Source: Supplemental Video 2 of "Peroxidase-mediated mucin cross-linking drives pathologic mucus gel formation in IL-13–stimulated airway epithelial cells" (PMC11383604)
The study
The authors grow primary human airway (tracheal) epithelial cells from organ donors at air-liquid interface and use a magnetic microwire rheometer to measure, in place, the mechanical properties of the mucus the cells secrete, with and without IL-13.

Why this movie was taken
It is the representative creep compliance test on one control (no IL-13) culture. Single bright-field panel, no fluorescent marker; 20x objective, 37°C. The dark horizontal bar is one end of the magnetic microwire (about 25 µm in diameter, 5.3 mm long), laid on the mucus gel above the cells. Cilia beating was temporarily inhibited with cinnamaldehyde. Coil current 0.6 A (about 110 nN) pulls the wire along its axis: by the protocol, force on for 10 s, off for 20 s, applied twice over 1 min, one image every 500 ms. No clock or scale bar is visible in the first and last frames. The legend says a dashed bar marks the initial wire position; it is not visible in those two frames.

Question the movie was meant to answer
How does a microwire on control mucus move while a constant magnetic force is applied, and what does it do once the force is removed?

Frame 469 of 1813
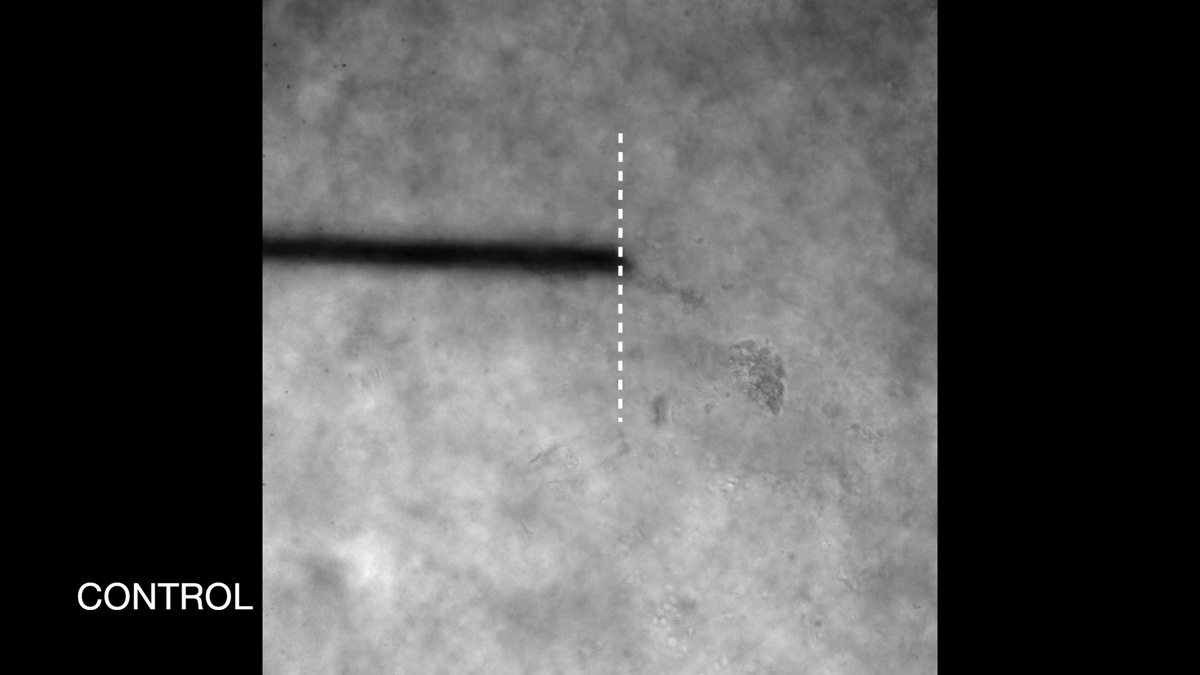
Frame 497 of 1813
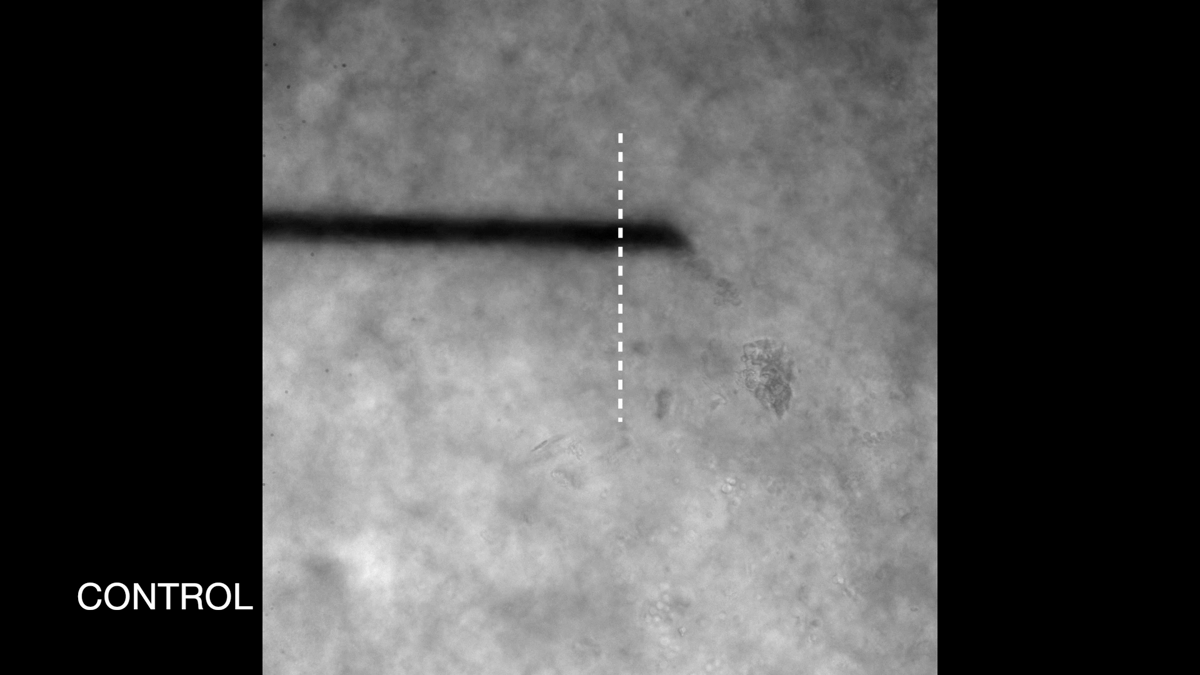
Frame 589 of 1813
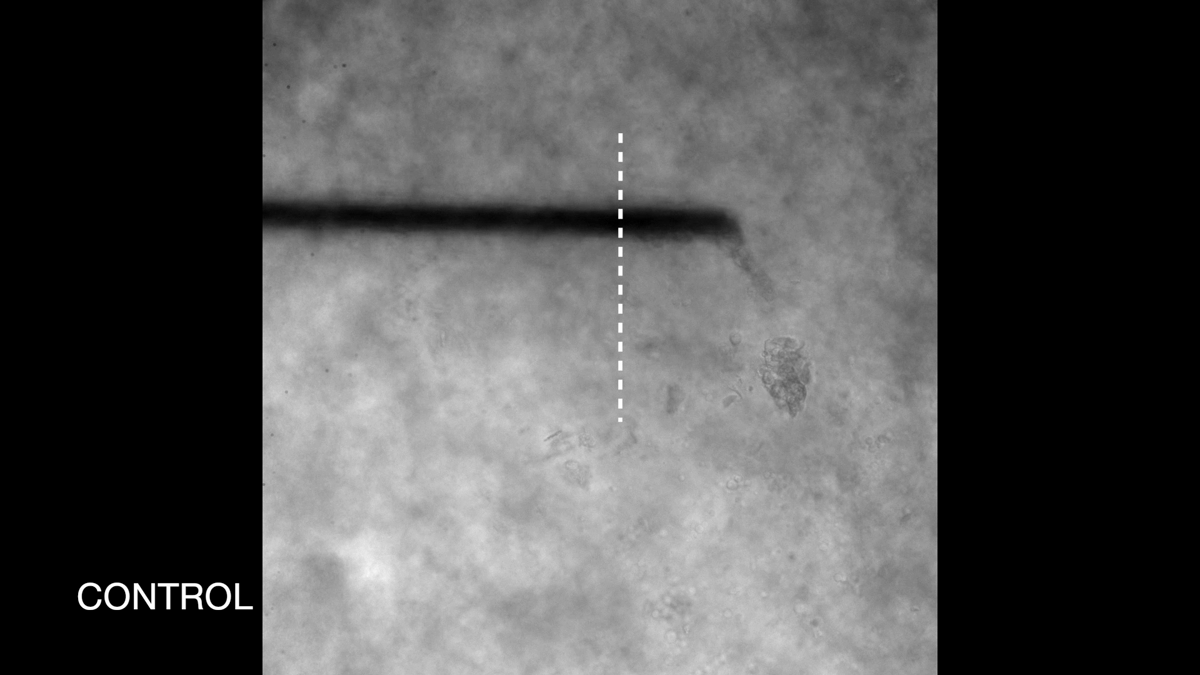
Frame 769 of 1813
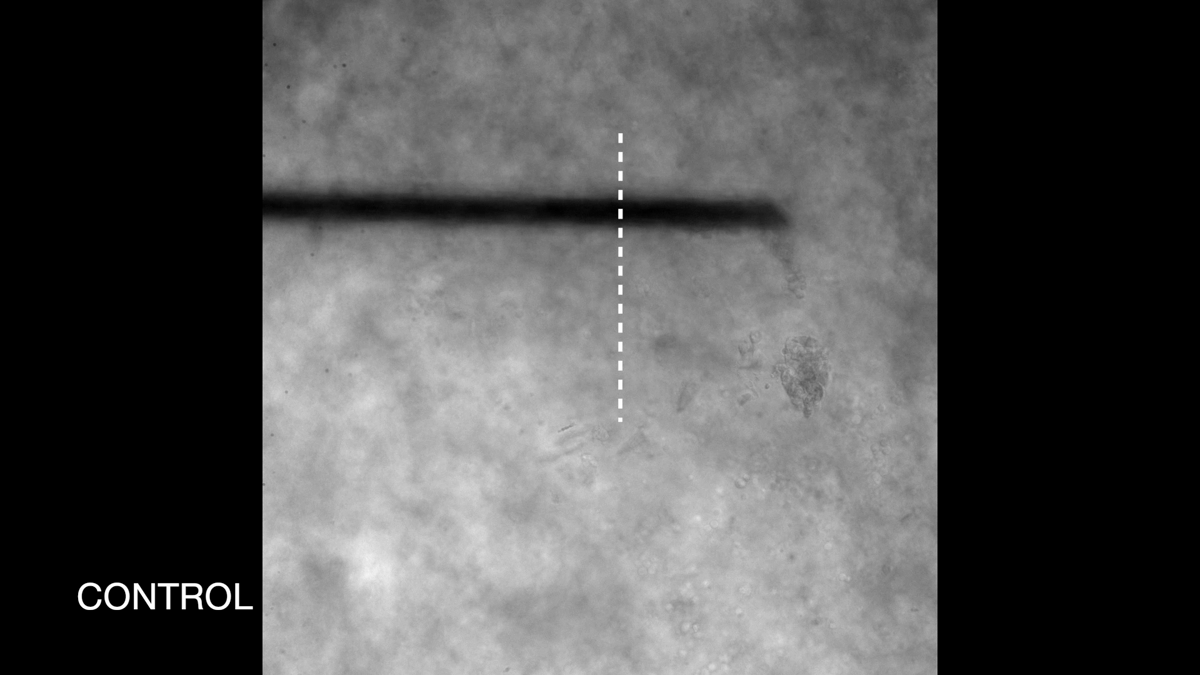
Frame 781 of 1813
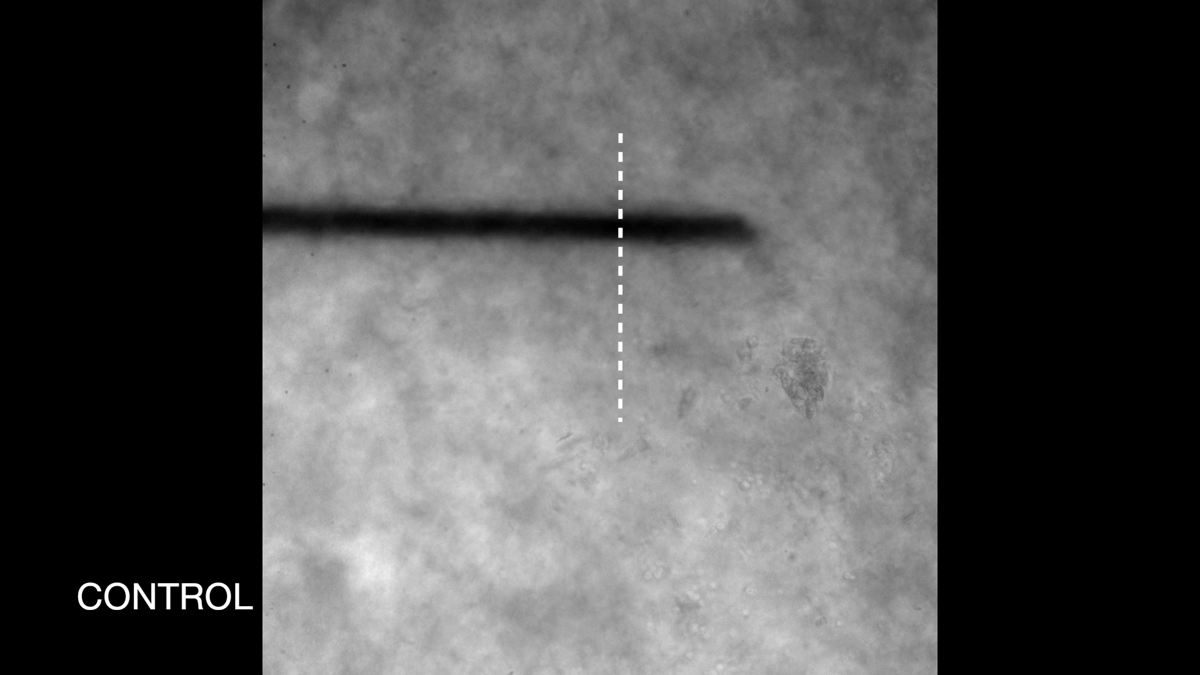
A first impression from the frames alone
Mucus creep and recoil resemble one weak power law, so the apparent permanent flow may be partly unfinished elastic recovery. The notes read the pull as stretching followed by flow at a nearly steady rate. Their distances (about 45 µm at 1 s, 87 µm at 4 s, 129 µm at 10 s) also fit displacement growing roughly as time to the power 0.45. Linear superposition of that law predicts recovery of about 24, 31, 62 and 71% at 0.5, 1, 9 and 17 s. The notes' distances give about 21, 36, 66 and 69%. No separate flow term is needed for most of the residue. The gel may have a broad spectrum of relaxation times, as in soft gels near a gel point, and forward drift could produce the apparent plateau by cancelling a slow recoil. The fit is imperfect: mid-recovery (about 4-5 s) is faster than predicted. It also depends on even playback and an inferred force onset.

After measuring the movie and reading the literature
Mucus stretch mimics flow; residue partly real flow
In one recording of pulled airway mucus, the stretch follows a smooth power law and about two thirds springs back; the steady-looking late slide is probably only partly true flow, but a single power law without flow or strong drift does not explain why the recoil stops early.

A magnetic wire on airway mucus slides forward when pulled and springs back when released. The first reader suggested that stretch and spring-back follow one weak power law, so apparently permanent flow may be unfinished recoil.

First, what weighs against a strong answer. Longer pulls, longer recovery and post-release drift cannot be seen. My reconstruction assumes linearity, yet Supplemental Figure 1 is not flat near this movie's force. All claims concern one recording.

The reader's numbers hold. The tip advances 155 px in 10 s and recovers 21, 36, 66 and 69% at 0.5, 1, 9 and 17 s. A power law fits the pull to 0.7 px, exponent 0.37-0.39 with fitted onset, 0.31-0.46 over plausible onsets. It predicts a residue of 17-29% against 31% raw or 24% drift-corrected; the late slope implies about 50%. So late sliding is probably not all flow. But the wire's sideways motion shows no such excess.

The claim that no flow is needed fares worse. At 15-20 s recoil has nearly stopped, while the law requires about -1 px/s; measured drift closes under half the gap. The second pull is not reduced, and the rebuilt compliance keeps a near-constant slope to 40 s instead of slowing. Joint fits favour several relaxation times plus flow (2.4 px) over the power law (8.0 raw, 5.2 drift-corrected). A power law with free drift reaches 3.1 px, equal to Burgers, but needs twice the measured drift, so it survives as a rival. Embedded debris stays displaced by 27 of 43 px, with drift included; its different recovery shows an uneven layer.

The single-law match repeats in 0 of 2 other movies. IL-13 mucus recovers almost fully, better than its creep exponent predicts; the other control saturates and is inconclusive. In the paper's plotted controls, eye-read, the late slope exceeds the residue modestly in 3 of 5, equals it in 1 and falls short in 1; three show flat plateaus, against slow recoil. A general bias in the reported viscosities is therefore not supported.

The paper reports partial recoil and fits a Burgers model to the 10 s pull; I found no power law there. Power-law behaviour of culture mucus (nearest), weak power laws in sputum, multiple modes and incomplete power-law recovery elsewhere are published. What remains is one modest check of creep against recoil in place. The molecular cause and any gel-point link are untested.

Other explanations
(1) Pure power law, residue only unfinished recoil, with drift hiding the slow recoil: about 15%. FOR: two-parameter pull fit; 20 s residue within or near its range; free-drift joint fit equals Burgers. AGAINST: needs 0.88 px/s drift, twice measured; measured drift closes under half the recoil gap; pull 2 not reduced (law implies about 6 px less, my arithmetic); rebuilt slope constant.
(2) Burgers liquid with one retardation time, as the paper fits: about 8%. FOR: tolerable joint fit. AGAINST: fitted to the pull alone it overpredicts residue 1.7-2.1 times.
(3) Nonlinear yielding, softening or slip: about 15%, raised after opening Supplemental Fig 1. FOR: there, viscosity rises about 3- and 8-fold between the two lowest forces (eye-read, about 75 to 125 nN) and compliance falls about 2.5-fold in one of two inserts; pull 2 gain; uneven debris response. AGAINST: roughly flat above about 125 nN, and fitted stress dependence there is thickening, not yielding.
(4) Playback, stage drift or tracking artefact: about 2%. Even cadence, static background, lateral motion independently recovers 70%.

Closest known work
NEAREST: PMC3928107 (opened): human bronchial culture mucus; 1 micron beads show a uniform power-law mean square displacement over 30 s, gel point 4-5 wt%. Same: power-law mechanics of culture mucus, gel-point idea. Differs: passive, microscale, no creep and recoil.
PMC7518272 (opened): sputum moduli follow a weak power law, as in cultured mucus. Differs: oscillatory, ex situ.
PMC4975472 (opened): HBE mucus needs about five relaxation modes; single modes 'fail miserably'. Same: single-mode fits inadequate. Differs: cone-and-plate.
PMC7417586 (opened): magnetic tweezer creep of cells and collagen is weak power law; recovery tested by superposition and found incomplete. Same test and partial failure; different material.
PMC6894196 (opened, review): lists mucus creep tests; no such test in passages seen.
PMC11383604 (opened): source. Its microwire method paper (ref 9) was not found or read.
LEFT AS NEW: only the creep-to-recoil check on mucus in place, in one control recording.

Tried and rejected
Early trackers failed through a clipped window and the dashed line; replaced in a check. Debris template lost lock in pull 2; refreshed template used (correlation down to 0.60). The 'small' marker in a check locked on a fixed pattern and was discarded. Video 1 rebuilt compliance is unphysical (falling slopes), so only gross recovery is used. Figure values were read by eye, not digitised. Measured constant drift does not rescue the pure power law; free drift does only at twice the measured rate. An earlier version said reported viscosities would generally be lower bounds; withdrawn after the Fig 3A count. It also took linearity from the Supplemental Fig 1 legend; the figure itself is not flat near 110 nN.

